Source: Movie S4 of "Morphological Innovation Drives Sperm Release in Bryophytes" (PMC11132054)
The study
The authors film antheridia (the male, sperm-producing organs) of the moss Physcomitrium patens in water, measure the shape and walls of their cells, and compare wild type with a mutant and with a liverwort. A P. patens antheridium is a capsule made of a single layer of sterile jacket cells, with two apical cells forming its apex, around a mass of spermatogenous cells. Mature apical and jacket cells are highly vacuolated, with chloroplasts pushed against their inner walls.

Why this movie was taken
It is a close view used to follow a mature antheridium in water in detail. An antheridium isolated by hand was placed on a slide in pure water and imaged at once by transmitted light. Presumably wild type (Gransden strain); the caption does not say. There is no fluorescent marker; the colours are not a reporter. Single panel, no labels; the apex appears to be at the left. The related figure was recorded at 15 frames per second; whether this file keeps that rate is not stated, and no clock is printed. Scale bar 10 µm.

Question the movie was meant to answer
What happens to the apical cells, the jacket cells and the contents of a mature antheridium in water, in what order and how fast?

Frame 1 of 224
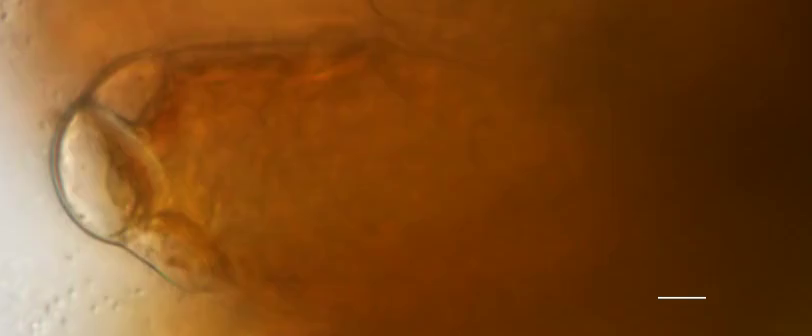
The antheridium is still closed, and its swollen apical cells seal the tip over the sperm mass. The larger, clear cell bulges into the water beneath a smooth, unbroken, convex outer wall. Its pale interior fits a big central vacuole, with the denser material along its inner side probably cytoplasm and chloroplasts pressed against the inner wall. A second clear cell shares the domed outer wall and meets the first along an oblique partition, so it is probably the other apical cell. On the opposite side a notch in the outline marks the first jacket cell, and the single-layered jacket continues back along the capsule. The dense, pigmented body behind hides any individual sperm.

A moss antheridium protects its developing sperm and must open when free water arrives, because the flagellated sperm have to swim to an egg. In this moss, the contents of a ripe antheridium are described as already under pressure behind a fragile cap cell (PMC5424408). Highly vacuolated cells in pure water also tend to draw in water by osmosis, loading their own walls. The order and speed of changes in apical cells, jacket and contents should help separate these forces. The rounded tip suggests turgor, but one frame cannot show whether pressure is still rising, and no sperm have visibly escaped.

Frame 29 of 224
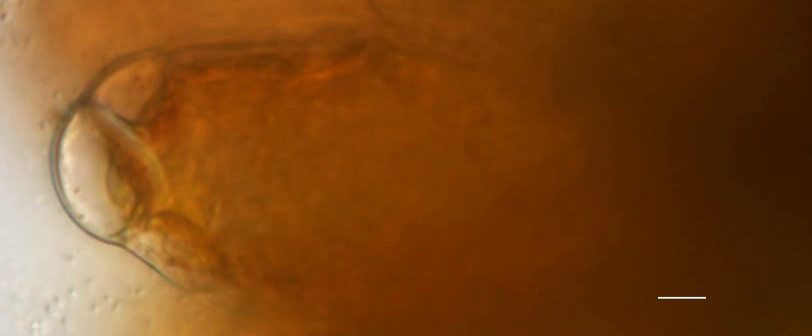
The antheridium stays sealed, and its apical cell holds its shape. The outer wall keeps the same smooth curve, the junctions with the flanking jacket cells remain in place, and the sperm mass has not moved toward the tip. If the apical cell is taking up water, its wall is resisting with no visible stretch. Pressure could still be climbing, since a stiff wall can gain considerable turgor with little strain, but a steady turgid state would look the same.

Inside the apical cell, a small particle wanders a few micrometres through the clear interior, and specks in the neighbouring jacket cell also shift slightly. This supports the earlier reading of large, fluid-filled vacuoles. The motion is probably Brownian drift, perhaps with some flow, and does not by itself show water entry. The denser cytoplasm stays along the inner side, so neither cell has visibly burst or collapsed. Whatever opens the capsule has not yet produced a visible failure.

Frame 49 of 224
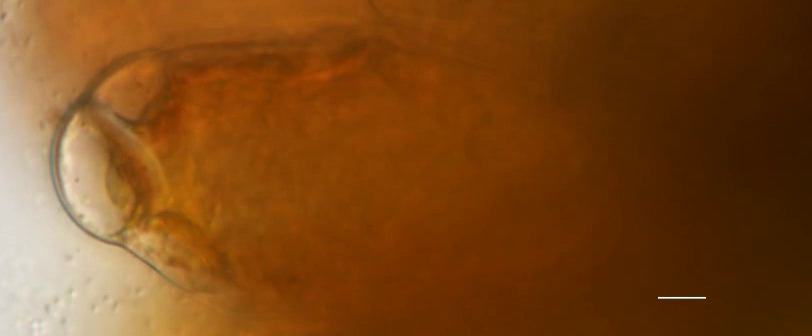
The antheridium remains sealed, with no visible swelling or yielding at its tip. The apical cell's outer wall keeps its curve, its joints with the neighbouring jacket cells hold, and the pigmented contents have not advanced. If the file keeps 15 frames per second, this adds only about 1.3 s, so slow water uptake could still be raising turgor without measurable wall strain.

The vacuole of the apical cell still appears intact. Its small particles wander over short distances without streaming together toward any part of the wall, as a leak would probably make them do, and the denser cytoplasm keeps its outline along the inner side. The inner wall has not visibly bowed outward either, so there is no sign yet that the sperm mass is pushing the apical cell harder. The capsule is therefore in a mechanical standoff, whether pressure is steady or still building.

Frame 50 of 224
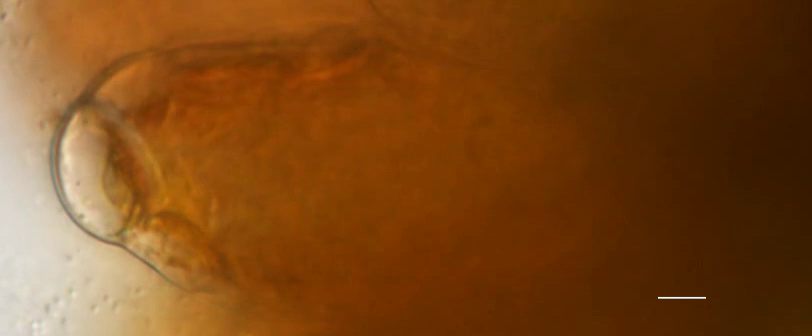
The standoff ends abruptly in the smaller apical-side cell, which loses its turgid shape within a single frame (about 0.07 s if the file keeps 15 frames per second). Its sharply outlined inner boundary, which had bulged toward the sperm mass, disappears, and pigmented material now occupies part of its formerly clear interior. Because its outer wall remains a continuous curve and nothing visibly spurts into the water, the cell has probably burst inward, releasing vacuolar sap into the capsule. The speed fits the sudden failure of a pressurised wall better than gradual deflation, but the breach itself is not resolved.

The larger apical cell keeps its vacuole and convex outer wall, shifting only slightly along its inner side, so the capsule stays sealed. Inward bursting could add fluid and pressure around the sperm; no forward surge is visible yet. The failed cell shares the tip dome and a partition with its neighbour, so it is probably the second apical cell, which would make this the first half of the cap to give way.

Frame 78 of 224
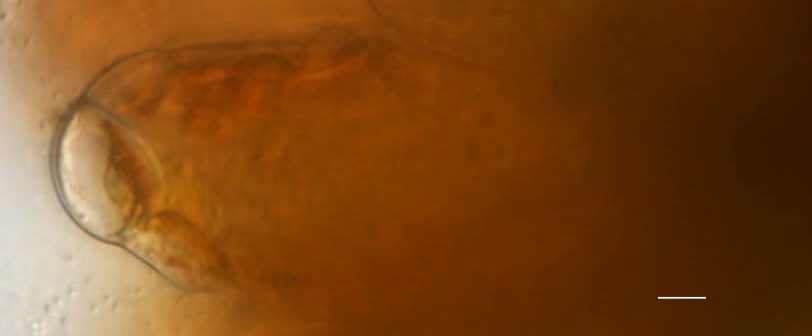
The burst cell has moved from sudden failure to slow infilling. Over about 1.9 s (if 15 frames per second), its remaining clear space is progressively invaded as pigmented material creeps toward the outer wall and the junction with the larger apical cell. Most of this shift comes early, and little changes toward the end, as expected if the pressure difference vanished with the burst and only slow, viscous rearrangement remained. The material may be the cell's own cytoplasm and chloroplasts, sperm-mass contents entering through a breach, or both.

The outer wall keeps its arc while its rim becomes a finer line, perhaps because the cell lining has come away from it or its refraction has changed. The partition also sharpens into a thin line that stays bowed toward the burst cell, as expected when only the larger apical cell is still pressurised. With no visible shrinkage of the capsule or jet outside, inward release of sap remains the best explanation.

The larger apical cell still holds its vacuole and curvature, so it remains the plug, and its outer wall has not moved measurably. Any added internal pressure has not yet overcome it.

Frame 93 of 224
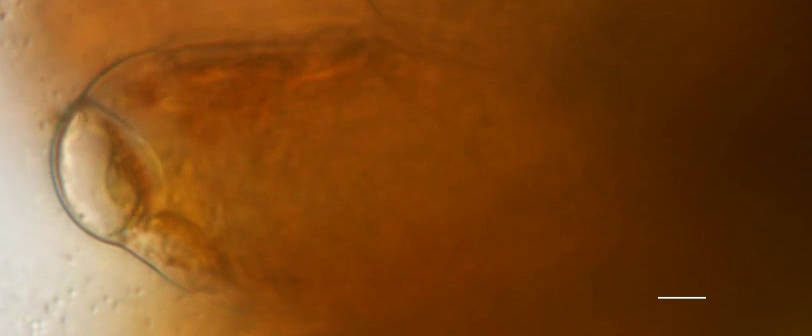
The burst cell keeps loosening inside, while the larger apical cell still holds the capsule shut. Over about 1 s (if 15 frames per second), pigmented material in and behind the burst cell regroups. A diffuse patch near the apical cell gathers into a denser clump, and the strands farther back blur and merge. This is drift and regrouping rather than a surge toward the tip. It fits chloroplasts and cytoplasm, no longer held by an intact vacuole, being carried by weak residual flow, though slow movement of the sperm mass beneath could contribute.

The burst cell's outer wall keeps its arc, so the wall shell remains standing although the cell has probably lost its turgor. The larger apical cell's vacuole, inner cytoplasm and convex wall are essentially unchanged, the partition still bows away from it, and the jacket cell flanking its other side also holds its shape. Failure has therefore not yet spread visibly to these neighbours, and no contents are escaping. Any fluid released into the capsule has not produced a visible push on the apical cell.

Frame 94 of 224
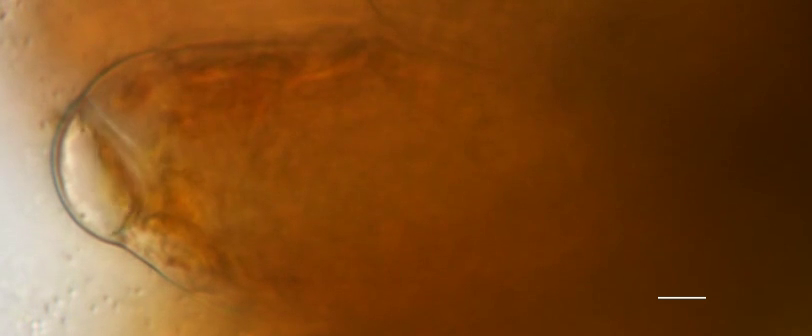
The larger apical cell now abruptly loses turgor, one frame after it still looked pressurised and about 2.9 s after its neighbour burst (if 15 frames per second). The wall it shares with the burst cell had bowed several micrometres away from it, toward the sperm mass. That bow now flattens to a nearly straight pale line running from the outer junction, and the chloroplast-rich cytoplasm shifts toward the tip. The clear vacuolar space changes shape but hardly shrinks yet.

At the same instant the outer wall draws in by about 0.2–0.3 µm along its arc, as a stretched wall should when its turgor is relieved, and nothing jets into the water. An intact cell squeezed from behind should have bulged instead, so the cell has probably lost sap inward through a ruptured inner wall, as its neighbour seemed to. The breach is not resolved, and a leak out of plane remains possible.

Two cells have thus failed one after the other. The added fluid could raise capsule pressure, but the outer apical wall still seals the sperm in, and the opposite jacket cell holds.

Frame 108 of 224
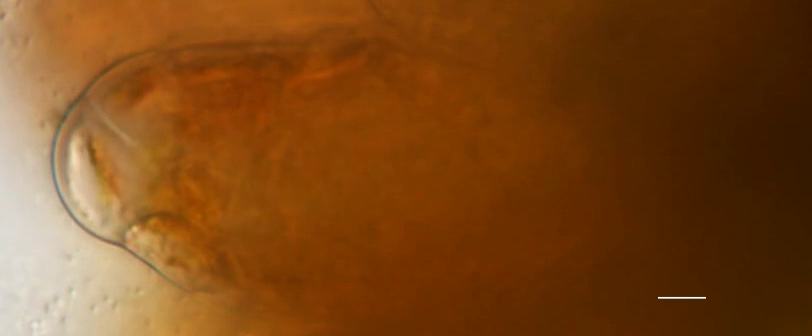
The apical cell's living contents now pull away from its walls, following the sudden turgor loss with about 0.9 s (if 15 frames per second) of slower shrinkage. The clear vacuolar space narrows by roughly a third. The chloroplast-rich band moves toward the tip, while the pale line behind it stays nearly still and a hazy gap opens between them. That line is therefore probably the wall shared with the burst cell, and the band a detaching protoplast.

The remaining clear space keeps a smooth edge, so some membrane probably still encloses it as sap drains. Pure water would not shrink an intact cell osmotically, so a leak fits better; capsule fluid entering through the inner breach could also push the protoplast forward.

The opposite flanking cell keeps its domed outline, now standing out sharply beside the shrinking contents. The outer wall neither bulges nor splits, and no sperm escape.

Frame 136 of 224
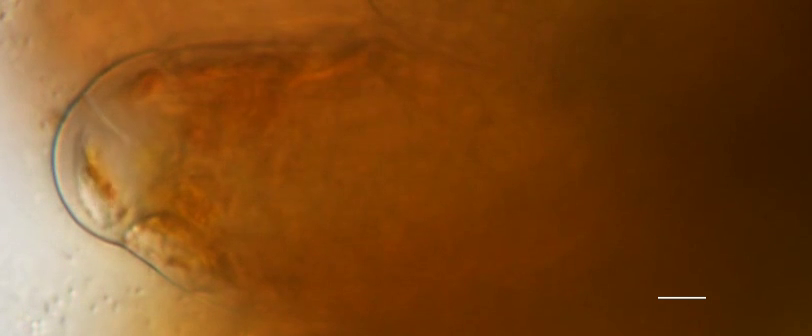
The apical cell's protoplast keeps collapsing over about 1.9 s (if 15 frames per second). Its clear vacuolar space loses most of its remaining visible area, probably two-thirds or more, with the greater part of the loss in the first half of the interval, retreating mostly from the side nearest the burst cell toward the junction with the intact flanking cell. The chloroplast band follows and becomes shorter and more compact, as expected when the membrane enclosing a draining vacuole contracts and gathers its cytoplasm.

The hazy zone widens behind the band and along part of the outer wall, so the protoplast is now withdrawing from that wall too. Capsule fluid probably enters the vacated space through an inner breach, which would explain why the wall shell keeps its volume and curve instead of caving in. External water seeping in could do the same.

The intact flanking cell keeps its domed boundary. The seal now seems to be mainly the outer wall, no longer backed by a turgid cell; it still holds, and no sperm emerge.

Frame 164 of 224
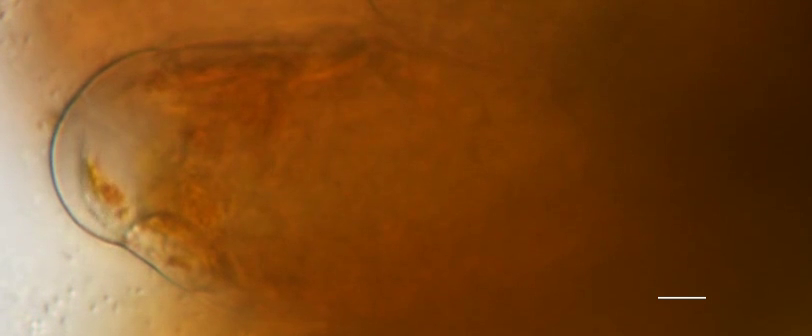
The outer apical wall now begins to yield. Over about 1.9 s (if 15 frames per second) it stays still at first, then creeps outward at the tip by roughly 0.3–0.6 µm, which brings it back to or slightly beyond where it stood while the cell was turgid. Its junction with the intact flanking cell barely moves. The two failed cells' contents are shrinking or spreading, so their own turgor is unlikely to drive this. More likely, pressure from the capsule now reaches the wall through breached inner walls. Swelling contents, still-turgid jacket cells or both could supply it; a wall softening under constant load would creep the same way.

The apical protoplast nears full collapse. Its bright vacuolar remnant dulls and loses its edge, and the chloroplasts bunch near the intact cell. The pale line, probably the partition between the two failed cells, fades, perhaps because it has tilted out of focus or the fluids on its two sides have become alike. The pigmented clump in the burst cell also disperses.

The intact flanking cell stays domed, the outer wall remains continuous, and no sperm have emerged.

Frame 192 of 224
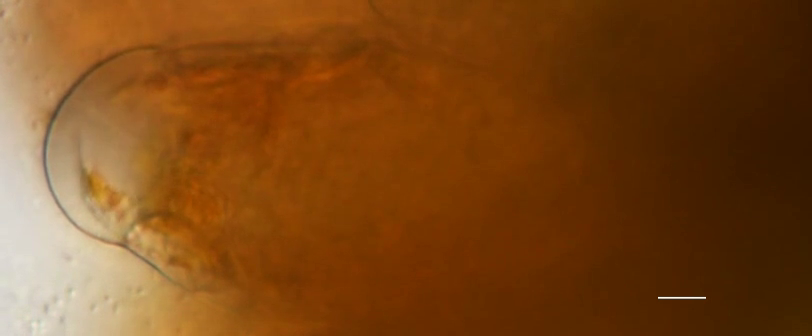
The failed tip is now inflating faster. Over about 1.9 s (if 15 frames per second), the outer apical wall moves outward by about 1.0–1.6 µm, roughly three times the previous interval's advance, while its junction with the intact flanking cell stays nearly fixed. The cap therefore bulges mainly over the apex and the side toward the burst cell, with that junction acting as a hinge. The jacket behind the cap does not measurably widen, so the yielding is confined to the tip.

The collapsed apical protoplast hardly changes and its chloroplast clump stays beside the intact cell, so the gap between it and the wall widens. A remnant left behind cannot be pushing the wall. This strengthens the case for capsule pressure transmitted through clear fluid, probably from swelling contents or turgid jacket cells. Acceleration could mean rising pressure or a wall weakening as it stretches; its outline looks somewhat finer, though focus could also do that.

The pigmented mass has not surged into the tip. The intact cell stays domed, the wall remains continuous, and no sperm emerge.

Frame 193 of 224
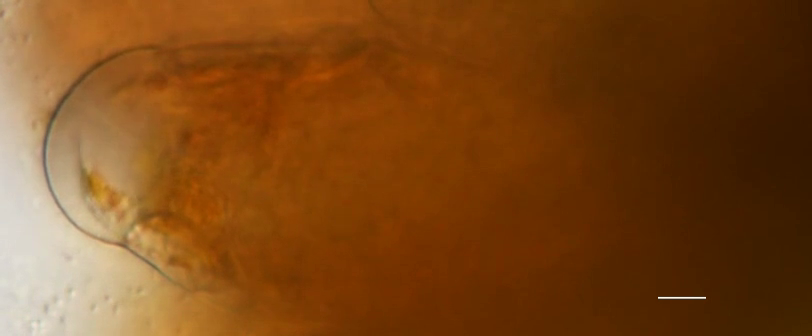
The swollen tip is still holding, with no visible change over this single frame (about 0.07 s if 15 frames per second). The outer apical wall remains continuous and keeps its curve, the collapsed protoplast and its chloroplast clump stay beside the domed flanking cell, and no sperm emerge.

At the previous interval's pace, the wall would advance only a few hundredths of a micrometre per frame, too little to see, so this neither confirms nor rules out continued inflation. It does show that no sudden failure comparable to the two cell collapses, each of which took a single frame, has occurred here. The stretched wall therefore probably still carries the capsule's pressure, and slow yielding has not yet become a visible rupture.

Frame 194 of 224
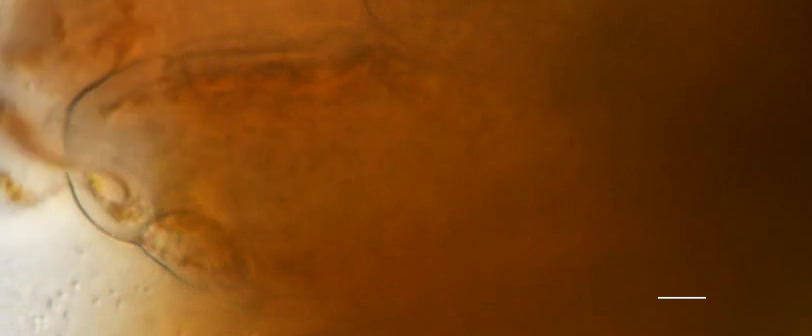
The outer apical wall bursts and the capsule opens, within a single frame (about 0.07 s if 15 frames per second). The wall is now interrupted at the apex, where a pigmented stream leads from the gap into the water. A chloroplast-like clump lies outside, probably torn from the collapsed apical cell, some of which remains within. The stream probably carries capsule contents, but individual sperm cannot be made out.

The tip recoils by about 4 µm and the junction with the intact flanking cell by nearly 3 µm. The jacket recoils too: its wall on the burst-cell side draws in toward the capsule's axis by about 1.5 µm, and its backward shift fades from about 2.5 µm near the tip to under 1 µm some 70 µm behind. The organ has therefore shortened and narrowed, rather than slid. The remaining apical wall flattens and kinks beside the breach. An elastic shell that loses its load behaves this way, so the whole capsule, not only the tip, was probably under pressure, with the outer apical wall as the last seal.

The intact flanking cell stays domed, so its turgor apparently survives; it and other jacket cells could still help squeeze contents out.

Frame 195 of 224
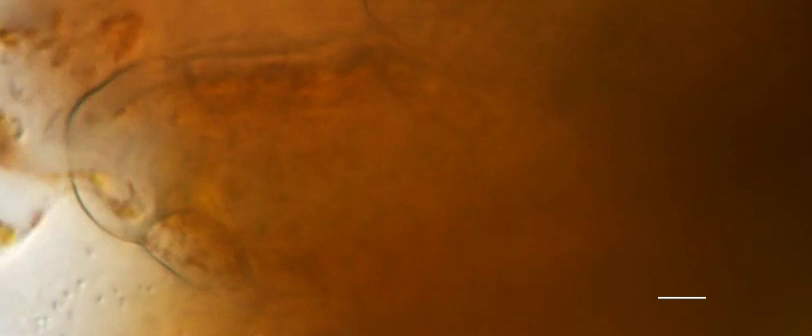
The antheridium is now discharging through the open apex, with fluid still driving material out after the wall's main recoil. The narrow stream seen one frame ago (about 0.07 s if 15 frames per second) has broadened into a diffuse outflow, and several rounded clumps now lie in the water ahead of the tip. Some contain chloroplast-like material, so they probably include apical-cell debris; others could be sperm-mass contents, but no individual swimming sperm can be identified. The outflow keeps a sharp, curved margin against the water, which suggests that it is a distinct, perhaps viscous fluid; sperm of this moss are described as embedded in a hydrophobic matrix (PMC5424408).

The tip and its flanking junction retreat only a little further, by under 1 µm, the jacket draws in by another 0.4 µm or so, and the kink relaxes into a smoother arc. Most elastic recoil was therefore nearly immediate, while expulsion continues, perhaps driven by residual capsule pressure, still-turgid jacket cells or swelling contents. Inside, the collapsed apical protoplast stays as a loop beside the gap, partly veiled by outflow. The flanking cell keeps roughly its domed shape.

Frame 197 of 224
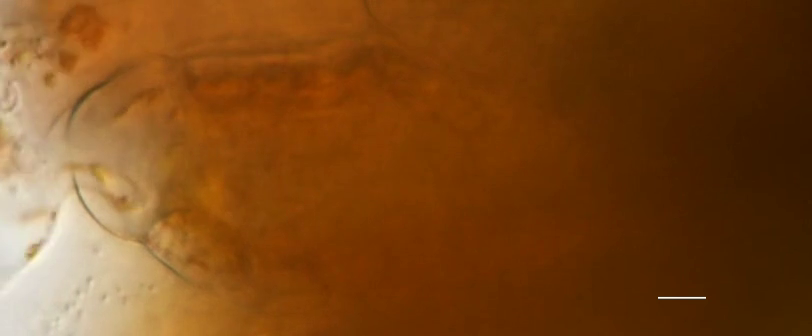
The antheridium keeps discharging through its torn apex. Over about 0.13 s (if 15 frames per second), the part of the outer wall between the two sharp arcs is veiled by outflow, and a strand of the collapsed apical protoplast now drapes over the lip on the larger apical cell's side. A second, thin arc stands off the wall on the burst-cell side and points into the water, perhaps the lifted edge of the tear. The pore itself may therefore lie largely above or below the focal plane.

Fluid evidently still leaves the capsule. One pigmented clump travels about 7 µm along the curved margin of the outflow, at roughly 50 µm/s, too fast and directed for Brownian drift. With most wall recoil over, residual pressure, swelling contents or turgid jacket cells probably sustain the flow, though momentum in the surrounding fluid may carry some clumps.

The collapsed apical remnant keeps its looped outline beside the pore, and the flanking cell stays domed. On the burst-cell side, a jacket cell behind the emptied tip now shows a crisp outline, so it too appears intact. No individual sperm are recognisable.

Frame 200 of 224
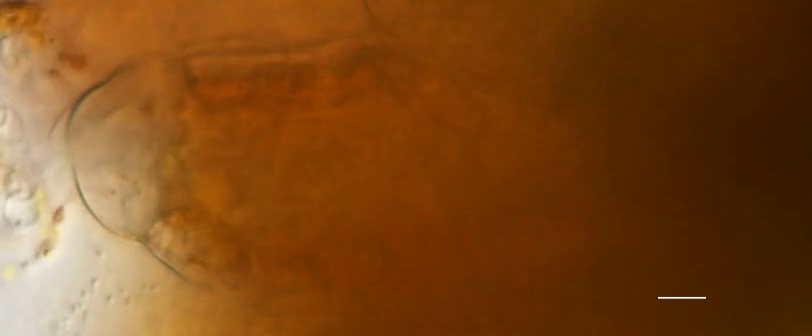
The outflow sweeps the collapsed apical protoplast out of the antheridium, clearing the exit for the sperm mass. Over about 0.2 s (if 15 frames per second), its chloroplasts and looped membrane first slide over the wall's lip. The loop then bulges into the water while still extending inside, and finally its outline vanishes from the tip. A rounded, vesicle-like body with chloroplasts beside it now lies several micrometres outside, probably the same remnant. Fluid drag from the emptying capsule is the likeliest cause, since a leaking protoplast has no obvious means of propelling itself.

The apical wall has little further recoil, and its two arcs nearly meet again through a faint line as the veil of material clears. The thin second arc still stands off the burst-cell side. The opening is therefore probably a tear lying mostly out of the focal plane, although partial closing remains possible.

The flanking cell stays domed. Fine specks occupy the remnant's former place, but no individual sperm are recognisable.

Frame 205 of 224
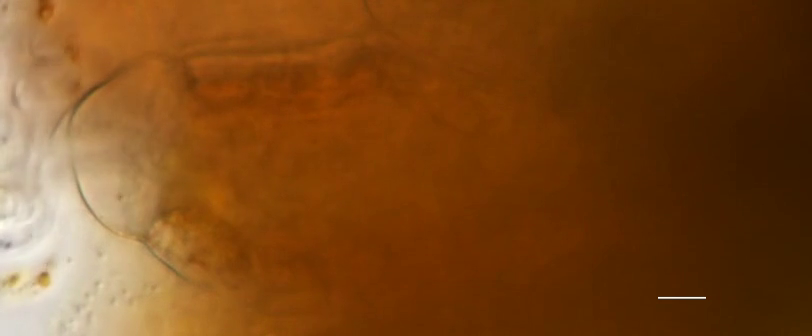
The antheridium is now emptying along a narrow path through its vacated tip. Over about 0.33 s (if 15 frames per second), a hazy, faintly streaked band spreads from the pigmented interior across the old apical-cell space to the gap between the two wall arcs. The streaks probably mark material moving too fast to resolve. Beside the intact flanking cell, a single particle hardly moves, so that part of the wall shell is a sheltered pocket outside the main flow.

Outside, the expelled chloroplast clump travels about 14 µm, sideways around the tip toward the flanking cell, at roughly 40 µm/s. It is probably pushed aside by discharge spreading into the water. The vesicle-like remnant is no longer distinct, and curved, layered contours occupy the water ahead of the pore; viscous capsule contents, perhaps sperm in a mucilaginous matrix, could produce these.

The wall hardly recoils further and the flanking cell stays domed. Sustained outflow therefore needs another drive, such as swelling contents or turgid jacket cells. No individual sperm are recognisable.

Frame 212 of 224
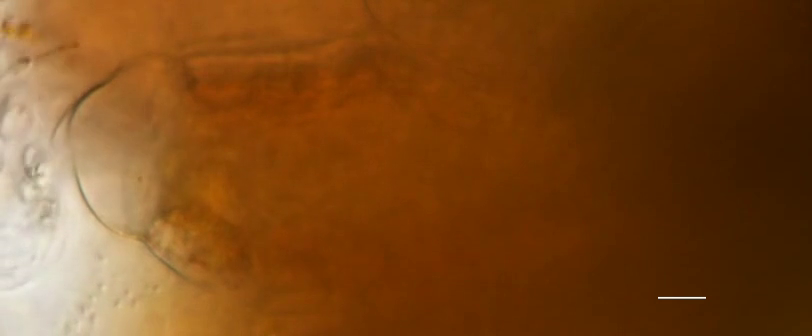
The antheridium keeps discharging, but the flow through its emptied tip becomes smoother. Over about 0.5 s (if 15 frames per second), the streaks across the old apical-cell space disappear and leave an even haze on the side toward the burst cell. That shading hardly deepens, so there is no clear sign that pigmented contents have advanced in a front. Flow inside may have slowed, or the fluid passing through may now be more uniform and carry fewer visible bodies.

Ahead of the pore, an irregular, refractile mass about 10 µm across appears, then changes shape but hardly travels, while the expelled chloroplast clump leaves the view. Its curved, dark-rimmed bodies recall the cohesive sperm mass released in this study's other films, which also follows the chloroplast debris out. Coiled sperm in a viscous matrix are therefore plausible, but no cells or flagella can be resolved, and membrane debris is possible.

Beside the flanking cell, the small particle moves 5–6 µm, inward and then toward the haze, suggesting slow recirculation beside the main outflow. Wall and domed flanking cell hold steady, so further elastic recoil is not driving release.

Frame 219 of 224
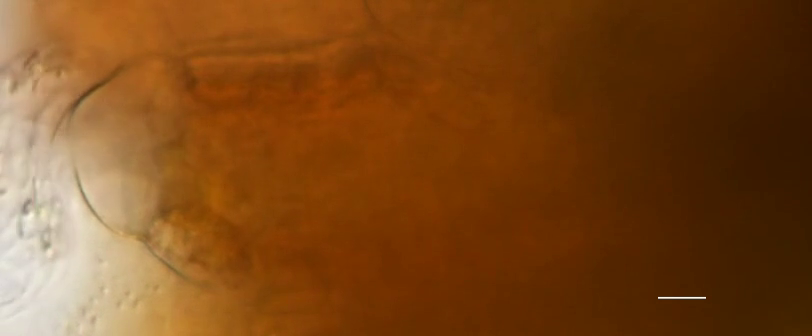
The antheridium goes on discharging unevenly. Over about 0.5 s (if 15 frames per second), the refractile mass outside drifts roughly 7 µm around the tip toward the flanking-cell side, fastest at the start (about 20 µm/s) and less than half that by the end. A rounded, vesicle-like body about 6 µm across follows the same course, and a pigmented clump leaves the view on the burst-cell side. Bodies of different kinds moving together suggest transport by fluid rather than swimming. The mass becomes more compact but stays together, consistent with sperm held in a viscous matrix or with membrane debris, and no sperm are recognisable.

Fine granules also gather outside the burst cell's wall, perhaps chloroplasts or other expelled contents. Inside, the haze keeps much the same extent, while the small particle beside the flanking cell drops out of sight, probably into the haze or out of focus.

The wall arcs and domed flanking cell hold steady. Overall motion in the water beside the tip fluctuates without a clear decline, so the slowing of this one mass could reflect a brief lull or distance from the pore rather than a fading drive.

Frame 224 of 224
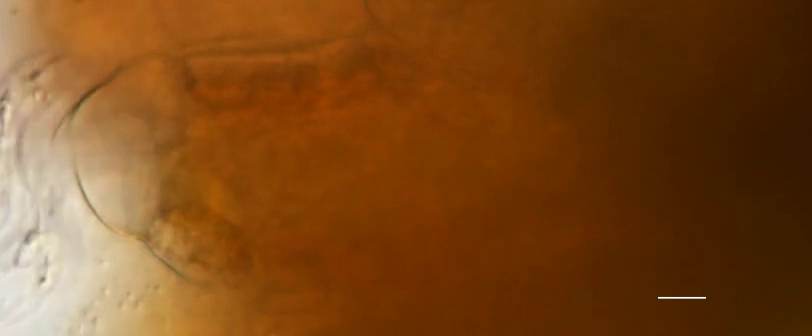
The antheridium is still discharging as the movie ends, and the flow outside has not died away. The refractile mass travels another 6–7 µm around the tip toward the flanking-cell side in about 0.33 s (if 15 frames per second), averaging about 20 µm/s, so it has regained its earlier speed and release seems to come in pulses. On the burst-cell side, granules regroup and spread, while curved contours persist ahead of the pore, fitting viscous contents still moving into the water. In this moss, rapid discharge of most of the sperm mass followed by a slow flow of the rest has been described (PMC5424408).

The wall arcs, haze and domed flanking cell barely change, so expulsion is not sustained by further visible recoil at the tip. Swelling contents or jacket turgor remain the candidates.

Overall, two tip cells, probably both apical cells, failed about 2.9 s apart, and the outer wall slowly bulged and burst about 6.7 s after the second failure. This staged opening probably turned stored pressure into rapid release, though no individual sperm or swimming can be recognised.

